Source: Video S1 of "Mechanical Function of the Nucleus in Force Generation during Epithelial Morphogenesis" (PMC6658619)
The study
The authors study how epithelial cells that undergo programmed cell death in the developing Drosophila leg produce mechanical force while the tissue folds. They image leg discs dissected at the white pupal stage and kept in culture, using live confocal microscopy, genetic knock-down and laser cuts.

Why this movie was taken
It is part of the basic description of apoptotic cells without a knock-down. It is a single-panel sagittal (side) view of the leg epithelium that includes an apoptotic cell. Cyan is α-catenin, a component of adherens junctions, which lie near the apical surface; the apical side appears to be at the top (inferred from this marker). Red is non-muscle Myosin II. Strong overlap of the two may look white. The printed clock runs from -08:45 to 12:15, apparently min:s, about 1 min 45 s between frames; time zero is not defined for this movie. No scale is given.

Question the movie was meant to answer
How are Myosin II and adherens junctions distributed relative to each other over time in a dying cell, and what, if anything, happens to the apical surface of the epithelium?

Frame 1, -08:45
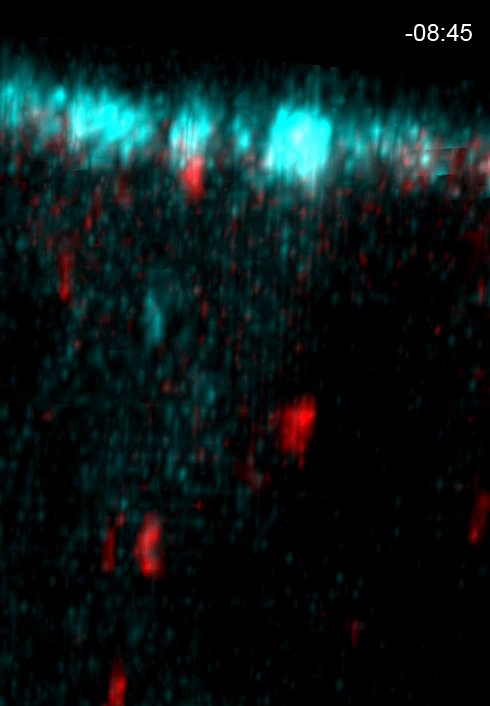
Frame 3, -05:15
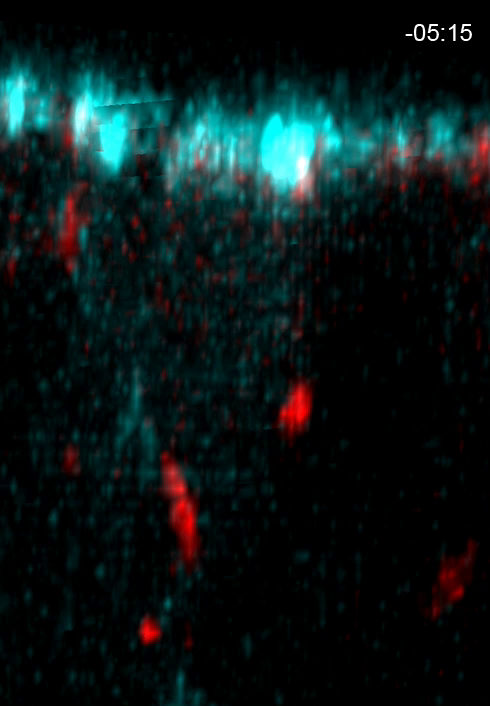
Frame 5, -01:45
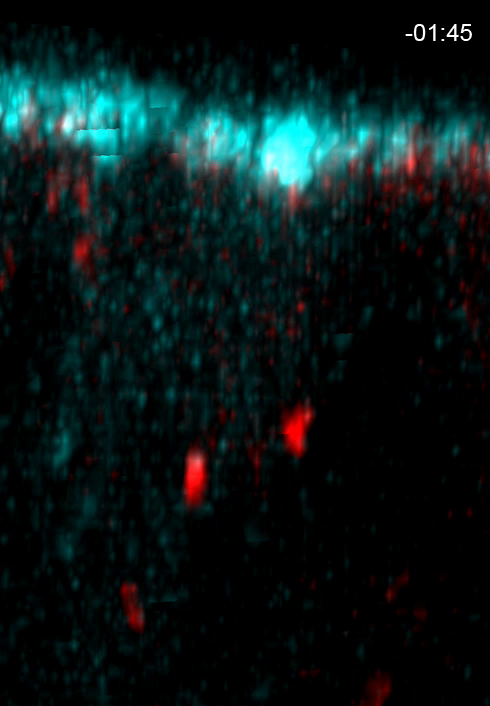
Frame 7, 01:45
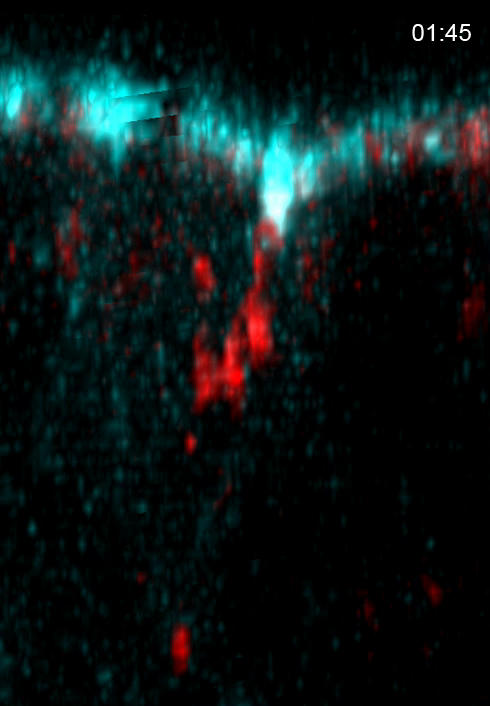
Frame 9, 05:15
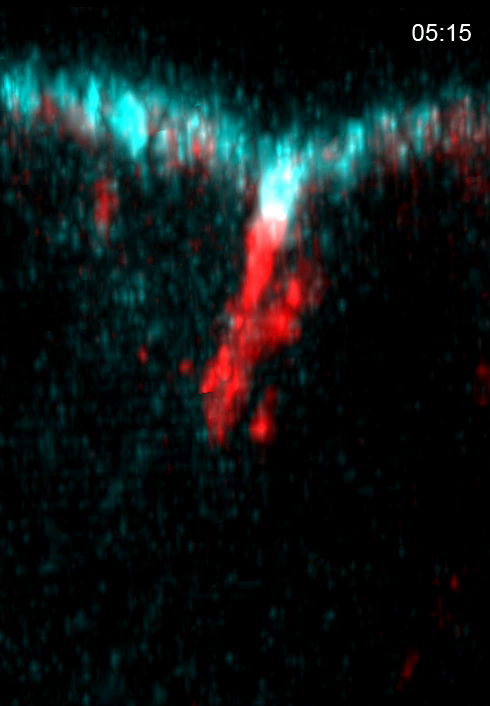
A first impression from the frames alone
A Myosin II body stays parked below the future dying apex for almost 9 minutes before the cable forms. Seen: from -08:45 to 00:00 a bright Myosin II body holds almost the same depth and lateral position below the patch, while other deep bodies move, stretch or vanish. It is gone from that site at 01:45, when the cable appears. From 05:15 onward the basal end of the dying cell's Myosin II stops at about the depth the body had, though laterally offset. Established: apico-basal cables in this tissue are reported to end on a basally anchored nucleus (PMC8681862). Inference: the body may mark a pre-positioned nuclear or perinuclear contractile pool, so the cable's far end could be set before the apical part exists, with the cable assembling from two ends. It could also belong to a neighbour.

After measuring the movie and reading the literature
Parked myosin spot is probably an ordinary neighbour
In one dying fly-leg cell, a bright myosin spot stays in place for almost nine minutes below the cell's apex, but it lies to the side of the cable that forms later and the cable grows past its depth, so it probably belongs to a neighbouring cell, though no cell outline was recorded to prove this.

The question is whether a deep Myosin II body below one dying leg cell marks in advance where the force-producing cable will end. The decisive labels (membrane, caspase, nucleus) are absent from this movie, so the owner of the body is untested.

The body is real. It holds its place in 6 of 6 frames from -08:45 to 00:00, with centroid SD of 8-9 px, steps of 13-25 px and steady brightness, and is gone at 01:45. By the Fig. 1B scale bar, read by eye, it wanders about 0.15 um and sits about 4.6 um below the junction patch. It is the stillest long track in this movie; one other body also lasts six frames while moving more.

The link to the cable is weak in this single case. The cable's lower end does not stop at the body's depth (y about 423): it reaches 467-488 at 03:30, then retracts through it. It lies 70-130 px to the left. At 01:45 the cable runs away from the body's column and nothing joins the two, though 105 s between frames could hide a fast move.

The nuclear reading is unlikely rather than excluded. Apoptotic nuclei lie in the basal half, and in Fig. 2E the nucleus starts roughly 11 um below the cable's apical end. Against me, the cable here is only about 5 um long, and apoptotic nuclei are known to be steadier before the cable. That the nucleus is placed and stabilised first is already the paper's model.

Deep Myosin II spots are ordinary here. Fig. 6C-D uses one in non-apoptotic tissue as a stable mark, and long-lived off-axis spots occur in 2 of 2 Myosin II movies. But no control is matched: Fig. 6 covers 50 s, mmc6 276 s, and the mmc5 spots move more. So I claim that such spots are common away from dying cells, not that they are equally still for nine minutes. The body is visible, unmarked, in the published Fig. 1B, outside the cable bracket.

I judge a neighbour's spot most likely (about 65%, inferred), lost as the tissue is pulled or through the clipped rendering, whose cut edges show in frames 7-10.

One lead remains. In 1 of 2 Myosin II movies (mmc5), mid-cell Myosin II on the cable axis is present for four frames before merging with the cable, above the nucleus. Assembly from pieces within the dying cell is not excluded; this off-axis body is poor evidence for it.

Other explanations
A. Pre-positioned perinuclear pool that fixes the cable's far end (about 7%). For: the cable ends at the apoptotic nucleus in the paper (Fig. 2E-F, 5A); apoptotic nuclei are less mobile before the cable (text, Fig. 4D), as this body is; and the longest cable seen here is only about 5 um, so if it reached the nucleus, that nucleus would be near the body's depth. Against: Fig. 2E's nucleus starts roughly 11 um below the cable's apical end (n = 1 image, by eye); apoptotic nuclei are in the basal half (n = 25, Fig. 2D); the cable overshoots the body's depth and ends to its side (n = 1). Not directly tested: no nuclear label.
B. A Myosin II piece inside the dying cell, not nuclear, later pulled into the cable (about 18%). For: disappears as the cable appears; in 1 of 2 movies (mmc5) mid-cell Myosin II on the axis (frames 1-4) merges with the cable at frame 5, about 100 px above the nucleus top. Against: at 01:45 the cable is about 100 px left of the site, with no intermediate in a 105 s gap; a small fragment beside the cable at 03:30-05:15 (about y 420, x 263) may be the same body, still outside.
C. Clip-plane or rendering effect as the whole story of the loss (about 10%). For: cut edges in frames 7-10. Against: cannot create six consistent frames.

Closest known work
Nearest: PMC6658619, the source paper (opened): same cell in Fig. 1B, nucleus in place before the cable, cable growing from the apex, deep Myosin II dot in non-apoptotic tissue (Fig. 6D). What is left as new is only the time for which this single spot stays put.
PMC6609679 (opened, passages): Snail-induced EMT in leg discs and mesoderm; apico-basal Myosin II cable forms during or after apical constriction; no parked deep body in passages read.
PMC8681862 (opened, passages): review; cable connects the apical surface to a basally anchored nucleus; no deep precursor in passages read.
PMC11058088 (opened, passages): leg folds, apical Sqh; nothing on deep bodies in passages read.
Monier et al. 2015 (Nature) is cited by these but was not returned by the searches and was not read.

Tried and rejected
Drift as cause of apparent stillness: the apical layer moves only 10-20 px. Bleaching: integrated red does not fall. Repeated frames: position and shape differ each frame. Cable end at body depth: measured at three thresholds; it overshoots, then retracts. Nuclear pool: judged unlikely on depth and offset, but not excluded, since the cable here is shorter than in Figs 1C and 2E. Two-ended assembly from the nucleus: in mmc5 a thin strand lies beside the nucleus top at frames 4-5, after apical Myosin II is already strong, so a basal start is not shown. 'Equally still spots in other movies': dropped, because mmc5 tracks move more once pixel size is considered and mmc6 is shorter. The nearest-neighbour linker may swap identities in mmc5.

